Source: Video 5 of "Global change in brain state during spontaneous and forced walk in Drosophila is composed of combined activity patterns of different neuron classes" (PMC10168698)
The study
The authors fix the head of an adult female fly to a holder, open the back of the head for imaging and leave the legs free to move on a small ball (air-supported, or styrofoam held by the fly). They record calcium signals across the whole brain by fast light field microscopy while filming behaviour, and compare walking, turning, grooming and rest.

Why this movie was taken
It belongs to the part on turning left or right, and concerns dopaminergic neurons. The genotype is not given in the caption; it is probably a dopaminergic driver (TH/DDC-Gal4 or similar) with UAS-GCaMP, brighter when calcium rises. Left panel: infrared view of the fly on its walking surface. Right panel: brain signal in grey, probably a maximum projection of the change in fluorescence (ΔF/F) through the volume. No regions are labelled. Frame rate, playback speed and scale are not stated, and no clock is printed.

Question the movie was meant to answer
Does activity in dopaminergic neurons vary with what the fly does, including the direction it turns, and if so where in the brain?

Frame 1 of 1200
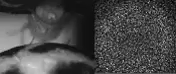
The system is an awake adult female fly whose head is fixed while her legs can still drive a ball, so her brain and behaviour can be followed together. The neurons of interest are probably dopaminergic: known clusters such as PAM, PPL1 and PPM3 are small, but their axons branch widely, reaching the mushroom bodies, central complex and other neuropils. When they fire, calcium enters through voltage-gated channels and GCaMP brightens, mostly in neurites and terminals, so the signal reports their activity, not dopamine release itself. In other work, dopaminergic neurons carry reward and punishment signals, and light field imaging with TH-Gal4 found a large-scale rise locked to walking, with little during grooming or rest (PMC6395010). The experiment asks whether activity here rises with walking, and whether turning favours one side of the brain, as might be expected if descending commands to the two sets of legs differ.

At this moment the dopaminergic population shows no resolvable event: the brain signal is fine grain throughout, with no neuropil outline and no left–right difference. That fits activity near the reference used for ΔF/F, which may be a running average rather than the resting level, and it would also hide weak responses beneath the noise. The fly has at least one leg reaching down to the walking surface, but a single posture cannot tell standing from a step, so her behavioural state remains open.

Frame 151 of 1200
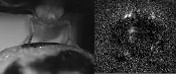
The fly walks in short bouts and turns in both directions. The ball's markings mostly sweep one way, but near frames 33–39 and 131–141 they clearly sweep the other way while her legs alternate between planted and lifted. That settles the posture left open earlier, although which direction is her left cannot be read from these views.

Her dopaminergic neurons follow these bouts. Calcium rises broadly on both sides of the central brain several times, most strongly near frame 81 together with a dorsal midline cluster, and the centre darkens again soon after the ball slows. The two reverse turns instead light a column of neurites just beside the midline, on one side only, with a small ventral spot below it, while the mirror site stays dark. At the second reverse turn the column is strongest, and it is still visible now. The same shape in the same place twice favours a real arbor over noise, and its pairing with the reverse turns suggests turn coding. It could lie in the posterior slope, where pan-neuronal imaging found turning signals (PMC6395010).

A pair of dorsal spots comes and goes on both sides of the midline, so it is not tied to one turn direction. The dark centre between bouts need not mean that tonic firing is lost: a running-average reference that includes the bouts would put rest below it, and brain movement can also distort ΔF/F.

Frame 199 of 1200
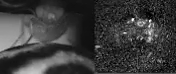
The fly makes a long series of turns in the common direction, and her dopaminergic population moves from the one-sided column to broad, bilateral recruitment. Calcium rises on both sides of the central brain to a peak near frame 167, with a small midline ring flanked by dorsal spots. It falls almost away near frame 181, when the ball briefly stops, and returns as the ball moves again. The ring might be ellipsoid body neuropil, which PPM3 dopaminergic neurons innervate (PMC2848596), but movement at the edge of a bright structure could also outline a ring.

The fluctuation therefore follows how fast she drives the ball, with a short lag that fits GCaMP's slow kinetics. Walking is not one uniform drive here: the population is recruited push by push.

The side bias has also reversed. Both sides are active, but the stronger neurites now form an elongated column on the opposite side of the midline from the patch of the reverse turns, at roughly the mirror position. Paired left and right neurites, each favoured by one turn direction, would explain this; the weaker side still responds, so any direction signal rides on a shared walking signal.

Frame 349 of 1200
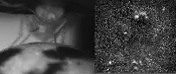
The fly stops walking, and calcium in her central dopaminergic neurites falls broadly below its reference level. Her turn ends by about frame 215; after that the ball barely rocks while her outer legs stay planted and her inner, probably front, legs swing repeatedly across the midline, so she is probably grooming rather than resting. The central signal stays low for about 100 frames despite this vigorous leg movement and recovers only as the ball begins to move again. Movement of the front legs alone evidently does not sustain the walking-associated signal, in line with other work on TH-Gal4 flies (PMC6395010), although brain displacement during grooming could contribute. The reversal argues against bleaching, but a depth below reference does not by itself show that tonic firing stops.

One branched lateral neurite, well outside the column beside the midline, brightens soon after the probable grooming begins and fades before it ends. It could be a neuron engaged by grooming, or the edge of a displaced brain, since it borders the dark region. Because it is a different site, it says nothing against the turn-linked column, which is dark on both sides here.

As stepping apparently resumes, a dorsal midline cluster lights up, but the strong bilateral rise has not returned.

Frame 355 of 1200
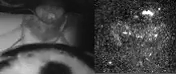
The fly resumes walking with a turn in the common direction, and her dopaminergic population is recruited again. Her legs swing and plant in new positions while the ball's markings sweep quickly to one side and then slow, which grooming would not produce. The dorsal cluster responds first, swelling into an intense patch that persists as her legs change position. Weaker calcium rises then build through the central brain on both sides, with a row of discrete spots crossing the midline, and the dark central region fills in. The broad activity missing in the last note has thus returned with stepping, supporting a link to walking rather than to leg movement in general.

The dorsal patch now lies mainly to one side of the probable midline, while its partner across it has dimmed. Turn-related drive to one hemisphere could explain this, but so could a sustained brain shift after grooming. The column beside the midline is only slightly stronger on the side favoured in the earlier turns this way, so most of the central rise is bilateral and probably reflects walking itself.

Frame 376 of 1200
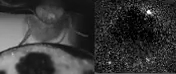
The fly's turn winds down to a pause, and her dopaminergic population follows it from broad activation to below reference. Calcium first strengthens on both sides of the central brain, with an elongated band on one side and a row of spots across the midline, as the ball's markings slow. It peaks near frame 359, then fades over about 15 frames, and once the ball is nearly still the dark central region returns and deepens. The fall trailing the ball probably reflects GCaMP's slow decay, perhaps with activity outlasting the steps.

This further stop-linked darkening strengthens the link to walking. Her legs are not at rest: one outer leg repeatedly lifts and returns while others stay planted, then one on the opposite side stretches out. Such movements without propulsion evidently do not sustain the central signal, although brain displacement could still deepen the dark area.

The one-sided dorsal patch dims, rebrightens as the ball stops, then shrinks to a compact spot. Its persistence without turning weakens my earlier suggestion of turn-related drive at that dorsal site; separate neurites or a motion edge are likelier.

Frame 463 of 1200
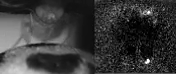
The fly makes two brief pushes in the common direction between two pauses, and her dopaminergic population again rises and falls with them. At first the ball hardly moves, her legs mostly stay planted and central calcium remains below reference. When the ball jumps near frame 417 and an outer leg swings out, the dark centre fills in; a second jump near frame 429 takes it higher. A pair of dorsal spots lights up on both sides of the midline, with a weaker cluster between and below them, and the column beside the midline is again somewhat stronger on the side favoured by this turn direction. After the ball slows, the centre darkens over about 30 frames, so the signal sums closely spaced pushes and then decays. This repeated stop-linked fall makes coincidence less likely, while the nearly symmetrical pair argues against a fixed one-sided dorsal response.

Near the end, the one-sided dorsal spot returns at its earlier resting site, beyond the walking pair, and thin parallel midline streaks appear. Both could mark edges of a displaced brain, so motion probably contributes to the resting pattern. One ventral spot brightened before the bout and persists throughout, so it does not follow walking; a separate neuron or slow drift could explain it.

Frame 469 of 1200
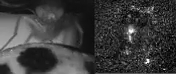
The fly breaks her pause with a fast turn in the reverse direction, and one local group of dopaminergic neurites responds far more than the rest. The ball's markings jump the opposite way from the recent turns, and an outer leg swings out and plants wide as its opposite partner bends. The column just beside the probable midline lights up with the first ball movement, while the rest of the centre is still dark. It then strengthens and extends ventrally as a thin, branching process. The site and shape match the column of the two earlier reverse turns, which favours a real neurite and its arbor over noise or a motion edge.

The dark centre then fills in, as in earlier bouts, but only to about reference level: the broad bilateral rise is missing. Three reverse turns have now recruited this side, while turns the other way recruited both sides with the bias across the midline. Turn direction is therefore the simplest explanation, better than chance firing of one neuron. The column stays bright as the ball slows, perhaps from slow GCaMP decay.

The dorsal resting spot breaks up and dims, supporting its link to pausing, while the ventral spot persists through both states.

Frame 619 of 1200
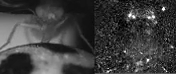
The fly completes her reverse turn, pauses for over 100 frames, and then moves off briefly in the common direction, and her central dopaminergic signal follows. The one-sided column peaks near frame 475 with the last fast sweep of the ball, joined by a weaker bilateral rise, and is gone within about 15 frames, so it was transient. Central calcium then sinks below reference while the ball stays fixed. Her inner legs keep swinging across the midline until about frame 563, probably a second grooming bout, and the branched lateral neurite of the first one returns at the same site. That repeat makes a grooming link more plausible, though displacement of the brain in the grooming posture could recur too.

Ventral tissue brightens slowly during this bout, then abruptly near frame 567 as an inner leg comes down onto the ball and the grooming-like movement ends. It is probably the gnathal ganglia or nearby. A change of leg posture could recruit it, but the curved streaks and paired lines at the ventral margin suggest brain displacement too. The dark centre also lightens from here, before the ball has moved.

Two dorsal groups brighten around the moment the ball starts to move, becoming nearly symmetrical and resembling the earlier walking pair, while the ventral signal begins to shrink. They favour a general locomotor response over turn direction. A far dorsal spot stays bright through this transition, weakening my claim that it marks pausing.

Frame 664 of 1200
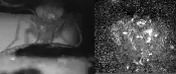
The fly pauses for about 20 frames, then walks in two pushes, and her dopaminergic population moves from suppression to its strongest broad recruitment. While the ball is nearly still, the dorsal pair vanishes and the central region sinks below reference, even as inner legs shift and an outer leg lifts high and stretches out. This again separates leg movement from the walking-associated signal, and the pair evidently belonged to the brief movement that had just ended.

Once the ball moves, the centre recovers gradually. A diffuse rise comes first, partly perhaps background since it reaches beyond the likely brain outline; strong calcium signals then appear at many sites on both sides as a second, faster push follows. The slow build-up fits summed drive from successive pushes plus GCaMP kinetics. The turn goes in the common direction, and the brightest cluster lies on the side favoured by earlier turns this way, although the other side is nearly as strong.

The far dorsal spot fades with walking, restoring its link to pausing. The ventral margin streaks also disappear and thin curved outlines emerge, so brain displacement probably contributes to both.

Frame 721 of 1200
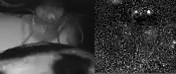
The fly stops, and her dopaminergic population falls from broad recruitment to suppression, then begins to recover as she moves again. As the ball settles, calcium fades first through most of the central brain, halving in under 10 frames, while a dorsal midline cluster lasts slightly longer. The dark region then deepens and spreads ventrally while the ball stays nearly fixed, although her inner legs shift near the midline, possibly grooming, and an outer leg lifts and stretches out. Loss of walking-related drive, followed by GCaMP decay, would explain this gradual fall.

Once the ball has turned, again in the common direction, and her stance has changed, the centre returns towards reference. The rise is weak and patchy, and stronger on the side that turns this way have favoured before.

One far dorsal spot appears during the pause, dims, then returns with a partner across the midline, so it does not simply mark pausing. Dark tissue just beneath this pair and the paired ventral midline streaks during the pause suggest brain displacement. The long-lasting ventral spot fades gradually, before the ball moves again, so slow drift suits it better than a response to behaviour.

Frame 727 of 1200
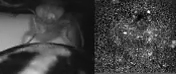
The fly takes vigorous steps, turning in the common direction, and the weak recovery in her dopaminergic population grows into bilateral recruitment. The ball's markings sweep sideways as one inner leg swings clear while its partner is planted near the midline; the ball then slows with a leg planted. Calcium rises in central neurites during the fast sweep and spreads more diffusely as the ball slows, again suggesting GCaMP decay or activity that outlasts propulsion.

The recruitment is uneven. One side forms a patchy band reaching ventrally, where a weak rise had already begun, whereas the other lights up mainly as a compact spot. That spot holds its position as the legs change posture, which favours a real neurite or cell body over a motion edge. The band lies on the side favoured in earlier turns this way and across the midline from the column of the reverse turns, so side-biased drive fits, but both sides respond and the difference is modest.

Of the far dorsal pair, one spot dims while the other persists, and the dark tissue beneath shrinks to a small midline patch, so residual displacement remains possible there.

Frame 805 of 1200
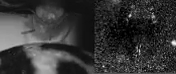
The fly makes one more burst in the common direction and then stops, and her central dopaminergic neurites go from bilateral recruitment to deep suppression. After a momentary slowing, the ball sweeps again near frames 735–737; calcium on both sides of the central brain stays high through this second burst, and the compact spot from the last note persists. As the ball settles, the centre falls below reference within about 15 frames and stays dark.

The ball then creeps and later rocks slightly as her legs reposition, ending with one bent and raised, yet the centre lightens only faintly and the broad rise does not return. The link I drew between ball movement and recruitment therefore needs narrowing: brisk stepping seems to be required, and small postural pushes probably are not enough.

At the stop, a bright band crosses the dorsal midline and soon vanishes, while flanking spots last longer. Real dorsal neurites could fire briefly here, but the band borders the dark region and thin V-shaped lines appear ventrally, so brain displacement probably contributes. Later, bilateral dorsal groups reappear over a still-dark centre, showing that they are not specific to walking.

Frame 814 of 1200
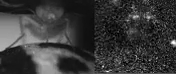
The fly plants her legs afresh and pushes the ball one way, then back at about the same speed, and her dopaminergic population starts to leave its suppressed state. One outer leg swings out and plants wide; the ball's markings go first in the common direction, then reverse almost to where they began. This is a brief reversal, either two small opposite turns or a rocking adjustment.

As the ball jumps, activity appears inside the dorsal resting spots. It becomes a strong, nearly symmetrical inner pair while the outer spots fade. The two sides shift toward each other, which a simple sideways brain shift could not produce, although movement in depth could. The last note's claim about dorsal groups thus needs refining: the outer spots fit rest, the inner pair movement.

The dark centre refills, and the ventral midline streaks vanish, so the brain probably shifts too. The inner pair stays bilateral through the reversal, which favours general movement drive. A weaker signal behaves differently: as the ball reverses, the column beside the midline brightens on the side of the earlier reverse turns, more than its mirror site. Even this small push thus repeats the turn-linked bias, although the response is weak. A bright far-lateral spot remains unchanged, so it does not follow these movements.

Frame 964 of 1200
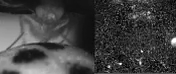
The fly halts for a pause of about 130 frames, and her central dopaminergic neurites sink into deep, wide suppression before recovering as she moves again. The rise in the last note was therefore a brief interruption, not the start of a sustained recovery. With the ball fixed, an inner leg lifts and then replants while the centre is dark, so this leg movement again fails to sustain the signal.

The dark region shrinks gradually from its ventral side late in the pause. Dorsal groups flare and fade at least three times while the ball is fixed, the last near frame 935 and gone before the ball moves near frame 951. A flare that ends before walking is a poor candidate for preparatory drive, and it weakens my claim that the inner pair marks movement; spontaneous dorsal activity or brain displacement are likelier.

As the ball turns in the common direction near frames 951–957, the centre recovers on both sides to about reference level, slightly more on the side this turn favours, then dips as the ball pauses with one leg raised. The far-lateral spot enlarges early in the pause and stays bright, while ventral spots persist into movement; neither simply follows walking, and slow drift remains possible.

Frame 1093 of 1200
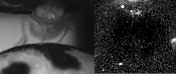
The fly walks in a series of pushes until about frame 1017 and then makes a long pause, and her dopaminergic population moves from strong bilateral recruitment to deep suppression. With a leg swung clear and the ball sweeping in the common direction, calcium rises across both sides of the central brain, peaking near frame 983. When the pushes become slower the signal drops to a lower plateau, about reference level but still well above rest, leaving dorsal activity on one side, and it rises slightly with the next push. Recruitment is thus graded with how hard she drives the ball. Once the ball is fixed, the centre sinks progressively. A final small ball shift and leg adjustment bring no clear recovery, supporting the idea that minor postural pushes are not enough.

The side bias expected for this turn direction is missing: the two columns beside the midline rise almost equally. Any turn signal is therefore variable, or swamped when the shared walking drive is strong.

The dorsal margin does the opposite of the centre: it is mostly dark late in the bout, then forms a pair, a band across the midline and finally a smaller cluster during the pause. Dopaminergic neurites with opposite tuning could do this, but the band borders the dark region and paired ventral streaks return, so brain displacement is at least as likely. The far-lateral spot shrinks late in the pause, while one ventral spot persists throughout, again independent of walking.

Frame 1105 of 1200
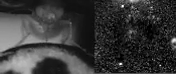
The fly breaks her pause with a turn in the reverse direction, and her dopaminergic population begins to leave suppression. She first replants one outer leg as the ball shifts slightly and then holds. A larger jump of the ball in the same direction follows, with that leg planted wide and its opposite partner repositioned, before the ball slows.

The centre is still deeply dark after the small shift, which again suggests that minor pushes recruit little. It begins to lighten during the hold, and with the larger jump the column beside the midline brightens, briefly elongating along the dorsoventral axis. This is the same site and shape as in the earlier reverse turns, including the small push back before the previous long pause, and its mirror site barely responds. Turn-related drive is now the best explanation; uneven recovery from suppression would not pick the same side each time the ball reverses. Faint dorsal spots appear on both sides, so the bias belongs to the column rather than to the whole hemisphere.

The dorsal midline cluster dims before the larger jump, and the far-lateral spot becomes ring-like, so brain displacement probably contributes to those two. The ventral spot persists, still independent of walking.

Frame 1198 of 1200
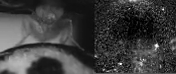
The fly settles into a final pause, and her dopaminergic population goes from a partial recovery to a split state, with the centre suppressed and ventral tissue recruited. As the ball slows, the column beside the midline vanishes, so its response ended with the turn. Once her legs are planted, the dark region widens and spreads ventrally, as after earlier stops.

Late in the pause, with the ball still fixed, a diffuse ventral rise begins on one side and then broadens, probably in the gnathal ganglia. A branched ventral midline patch joins it, and finally a compact lateral spot with a short process, which could be a real neurite. The rise precedes the last small ball shift and inner-leg change, so visible leg movement did not start it. Unseen proboscis or postural activity could have, though brain displacement could also contribute.

A one-sided dorsal cluster flares and disappears without turning, so dorsal side bias does not indicate turn direction. The column beside the midline does: it stays dark on both sides throughout this still period. Overall, the movie supports a central link to brisk walking, plus a side-biased response beside the midline that follows turn direction, most consistently for the reverse turns.

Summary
Dopaminergic neurons, probably labelled with GCaMP here, report spike-driven calcium entry in their branched neurites while the head-fixed fly steps on a ball. The population alternates between two states from the start. During brisk stepping, central neurites brighten on both sides (near frames 23, 81, 167, 359, 667, 737 and 983), and the level follows recent ball speed closely (correlation about 0.87 once GCaMP-like decay is allowed for). When the ball stops, the signal falls over about 10–30 frames (376, 463, 721, 805, 964, 1093). It stays low when her legs groom, shift or stretch, and small pushes raise it only a little. Walking-related drive, smoothed by GCaMP decay, explains this. Signal below reference at rest need not mean that tonic firing is lost, because a running-average reference that includes walking would produce it. On top of this shared signal, a column of neurites beside the midline brightens on one side whenever the ball turns in the less common direction (near 39, 141, 469, 813 and 1103). In the last pause (1198), the centre stayed low while ventral tissue, probably the gnathal ganglia, brightened. Brain displacement probably contributed to the dorsal bands and ventral streaks.

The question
Yes for walking, and in part for turning. Central activity on both sides rises with brisk walking and falls during pauses and probable grooming (about 225–325 and 491–563). The repeated reversals argue against bleaching. Earlier light field work with TH-Gal4 found the same walking-locked rise, with little activity during grooming or rest (PMC6395010).

Direction also matters. All five clear turns in the reverse direction (33–41, 133–145, 463–479, 811–817, 1093–1107) lit the column on the same side more than its mirror. Turns in the common direction recruited both sides, usually with the opposite bias (151–199, 664, 727). The left–right difference between the columns follows ball direction (correlation about 0.66, against at most 0.23 when the two traces are shifted in time). The limits are clear: this is one fly, the common-direction bias is absent near 965–1021, a weak rise of the same column occurs without turning near 571, and the views do not show which side is ipsilateral. The dorsal patches do not follow direction. The column could lie in the posterior slope, where pan-neuronal imaging found turning signals (PMC6395010), but regions cannot be named without a reference anatomy.

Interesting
First, leg movement without propulsion leaves the central signal as low as standing still, even in two long bouts of probable grooming. Dopaminergic neurons may follow locomotor drive rather than leg movement itself. Confidence is moderate to high for the correlation; co-expressing a calcium-insensitive red fluorophore would test for displacement.

Second, the one-sided column has the same place and shape in each reverse turn, with a thin ventral process at 469, and can light up while the rest of the centre is still dark. It could be one neuron or a small group that helps steer or reports the turn. Confidence is moderate for the link and low for the cause; sparse driver lines, many left and right turns aligned to ball rotation, and silencing would test it.

Third, a branched lateral neurite is bright in both bouts of probable grooming but not in other stationary pauses. It might be engaged by grooming, or be an edge exposed by the grooming posture. Confidence is low, with two examples; scored grooming and motion-corrected imaging would distinguish these.

